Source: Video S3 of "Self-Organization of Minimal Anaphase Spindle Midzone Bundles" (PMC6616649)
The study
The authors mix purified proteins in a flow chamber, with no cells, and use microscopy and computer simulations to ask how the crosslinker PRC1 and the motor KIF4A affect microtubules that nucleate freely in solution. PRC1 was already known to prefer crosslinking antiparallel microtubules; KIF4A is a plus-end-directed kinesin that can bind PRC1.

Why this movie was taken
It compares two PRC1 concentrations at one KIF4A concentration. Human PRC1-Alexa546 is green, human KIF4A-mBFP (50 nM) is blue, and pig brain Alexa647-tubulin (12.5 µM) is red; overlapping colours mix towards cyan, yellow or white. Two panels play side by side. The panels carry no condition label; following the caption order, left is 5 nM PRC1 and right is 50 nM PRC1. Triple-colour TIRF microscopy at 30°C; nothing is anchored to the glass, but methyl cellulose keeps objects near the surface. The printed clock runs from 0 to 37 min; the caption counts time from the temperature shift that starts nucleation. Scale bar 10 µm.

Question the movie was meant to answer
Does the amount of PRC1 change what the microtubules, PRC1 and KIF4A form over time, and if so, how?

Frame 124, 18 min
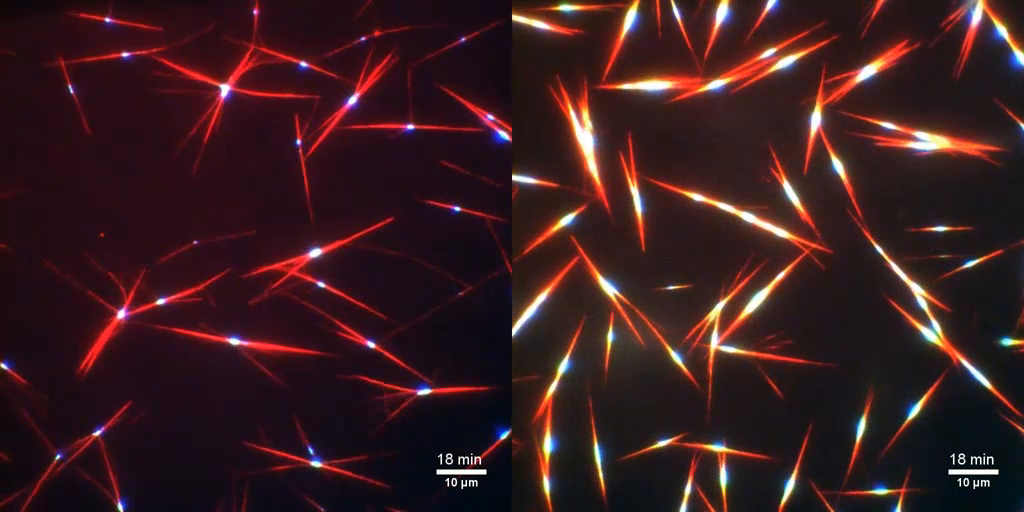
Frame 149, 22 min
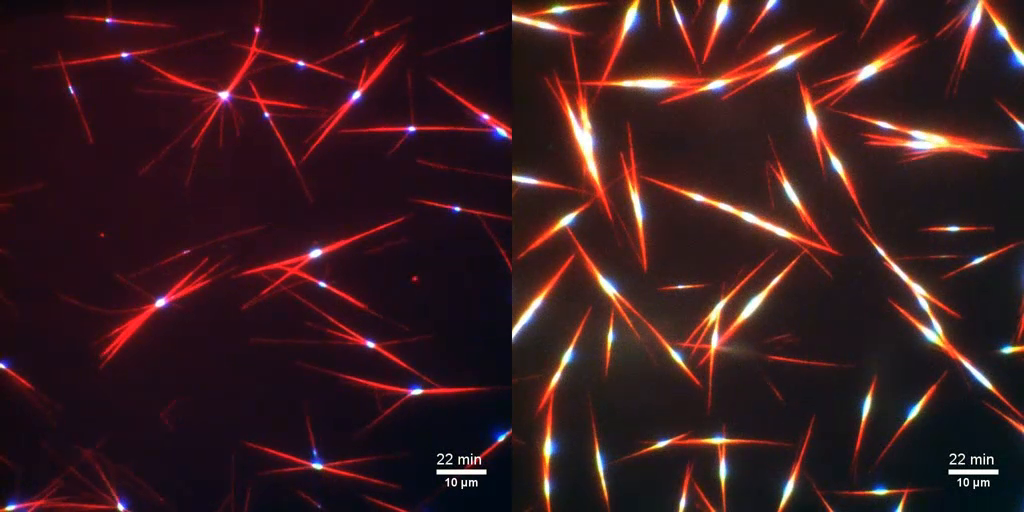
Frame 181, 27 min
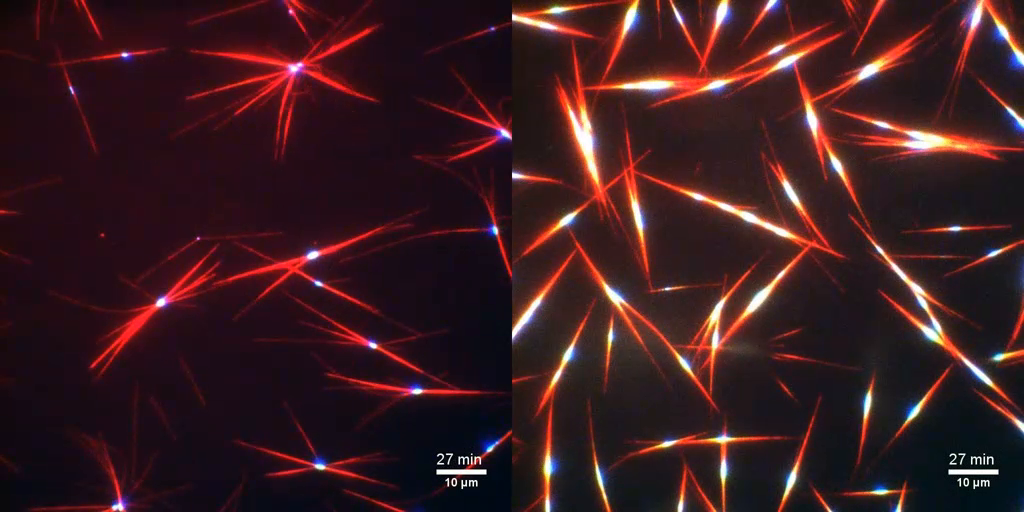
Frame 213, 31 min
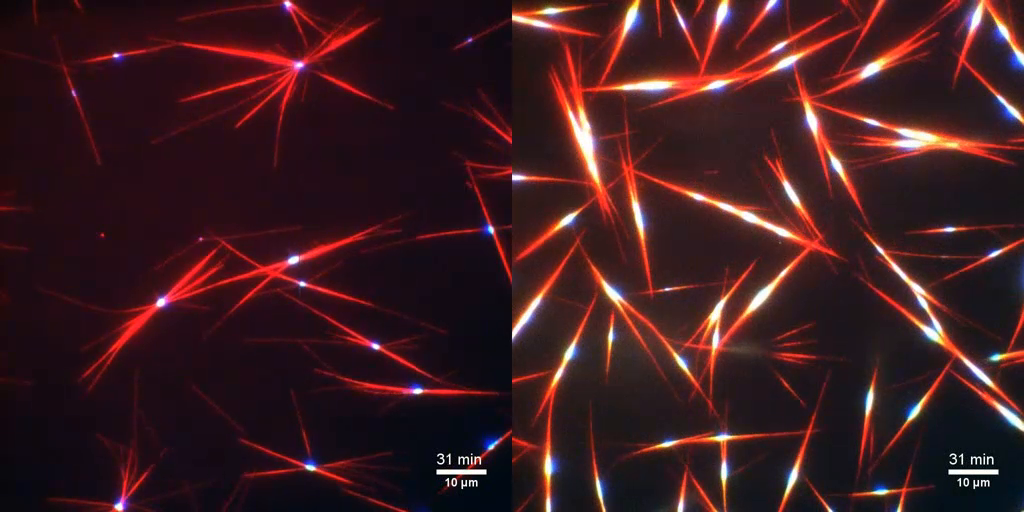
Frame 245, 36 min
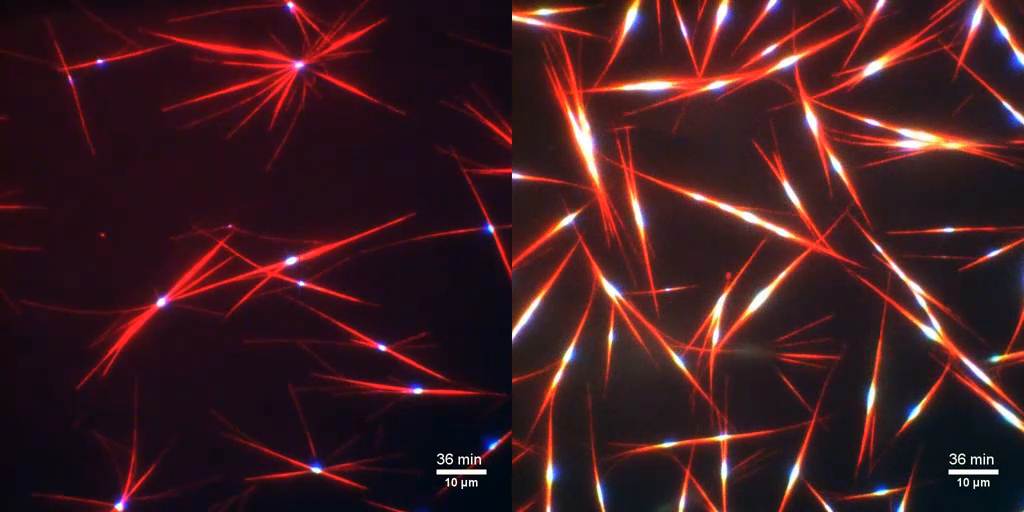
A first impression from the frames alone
The high-PRC1 network becomes ever more connected but does not contract. Seen: arms keep lengthening and crossing, and near 34-35 min an arm of the central chain reaches the large upper-left cluster, yet overlap positions barely change. Connectivity therefore rises without contraction, whereas far fewer contacts at 5 nM cause collapse. Inference: excess crosslinks act as a brake, or KIF4A per overlap is too low, so the material behaves like an arrested gel. Crowding and drag could contribute.

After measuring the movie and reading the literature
Crosslinker-rich microtubule bundles touch but rarely merge
In one filmed field with ten times more of the crosslinker PRC1, microtubule bundles kept growing and touching but almost none merged late (0-1 of about 51), while at low PRC1 several pulled together into star shapes.

Bundles made with PRC1 and KIF4A keep their plus ends in a bright central overlap while minus-end arms grow outwards. When bundles touch, KIF4A should draw their overlaps together; the source paper shows this at 5 nM PRC1 and 10 nM KIF4A. The finding says that at 50 nM PRC1 contacts multiply but nothing contracts.

The tests that would settle the cause (KIF4A titration at 50 nM PRC1, replicates, cutting) cannot be run on these files, and the graded comparison that can be run is mixed.

What is seen, in one field: from 18 to 37 min the 50 nM panel keeps its overlaps (50, then 52) while the 5 nM panel falls from 27 to 13. Overlaps lost beside a neighbour number 0-1 of 50-53 at 50 nM and 4-7 of 28-29 at 5 nM; at 5 nM fusion into asters is plain to see. In the central chain, the three gaps between four joined overlaps change by at most 0.2 um in about 28 minutes in the blue channel; the right chain shifts and two of its gaps shrink slightly.

Parts of the description need trimming. Arms lengthen, but connectivity does not rise steadily: components are about level and the largest one peaks near 27 min. The named arm does reach the upper-left cluster, but with earlier crossings beside it and only minutes left to see a pull. About 11 of 50 overlaps move more than 2.5 um, and some bundles joined early.

Why no late merging? A sparse field is not enough for merging: 10 nM PRC1 with 5 nM KIF4A, as sparse as the 5 nM field, has 0 of 32-33 near-neighbour losses, though KIF4A is lower too. Published pair experiments show that more PRC1 at fixed KIF4A slows sliding and more KIF4A restores it. Slow or stalled junctions at a high ratio are therefore my best explanation, at about 50%. Against a simple ratio rule, 20/50 also has 0 of 22-25 losses, and 10/50 is not distinguishable from 5/50, although one 20/50 pair is pulled together late. Drag or sticking to the glass surely contributes, since every condition slows as bundles grow. Junction polarity is untested, and 'gel' is not shown.

The paper reports fusion, PRC1 jamming and overlap length, but in what I read not fusion against PRC1. This looks like a bundle-scale case of a known pair-level brake.

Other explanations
1. Drag, crowding and surface retention (about 33% as the main cause; very probably contributes). FOR: median frame-to-frame step falls in every condition as bundles grow (5/50 0.32 to 0.06 um; 50/50 0.09 to 0.035; 20/50 0.20 to 0.036), 50/50 is least mobile already at 3 min, and 20/50 is as merger-free as 50/50. AGAINST: at 5 nM, bundles with long arms move up to 16 um into asters; sparse 10/5 does not merge. Sticking to glass not tested.
2. Junction geometry (about 12%): joints parallel, pulls balanced on both sides, or crossings not bonded. FOR: chains existed at frame 1; many contacts are projected crossings. AGAINST: ordinary contacts fuse at 5/10 (Fig. 2B). Polarity not testable here.
3. Too little time, display or detection artefact (about 5%). FOR: the late contact has 1-3 min to respond; saturation; one green chain peak lost late. AGAINST: two channels and two thresholds agree; drift small.

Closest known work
Nearest: PMC6200392 (opened, passages): PRC1+KIF4A sliding speed falls with PRC1:KIF4A ratio, is rescued by KIF4A, and sliding stalls. Same proteins and brake; immobilised microtubule pairs, not free bundles. Left as new: only the bundle-scale outcome, that joined free bundles do not merge at high ratio.
PMC6616649 (source, opened): bundle fusion and PRC1 jamming; no fusion against PRC1.
PMC9835929 (opened, passages): kinesin-4 alone gives merging asters, wormlike chains, contracting networks; no PRC1.
PMC9958361 (opened, passages): high connectivity hinders alignment and end gathering; motor crosslinker only, filaments keep gliding.
PMC6198040 (opened, passages): higher microtubule density hinders asters; other motors.
PMC10367440 (opened, passages): PRC1/MAP65 condensates gelate and grow asters; no KIF4A fusion in the passages read.

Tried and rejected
Connectivity by skeleton components: no steady rise. Distance change of nearby pairs: only n=5 at 5 nM, not used for significance. Joined-pair score: too few joined pairs outside 50/50. All overlaps lost inside the field: mixes mergers with focus loss and flicker, replaced by near-neighbour losses. Global drift: excluded. A frame-to-frame jump at frames 206-207 appears in both panels and does not move overlaps. Stillness alone as specific to 50 nM: rejected. A monotonic dependence on ratio: not supported, because 20/50 has no near-neighbour losses. My first statement of the chain compared two colour channels; corrected here to blue against blue.

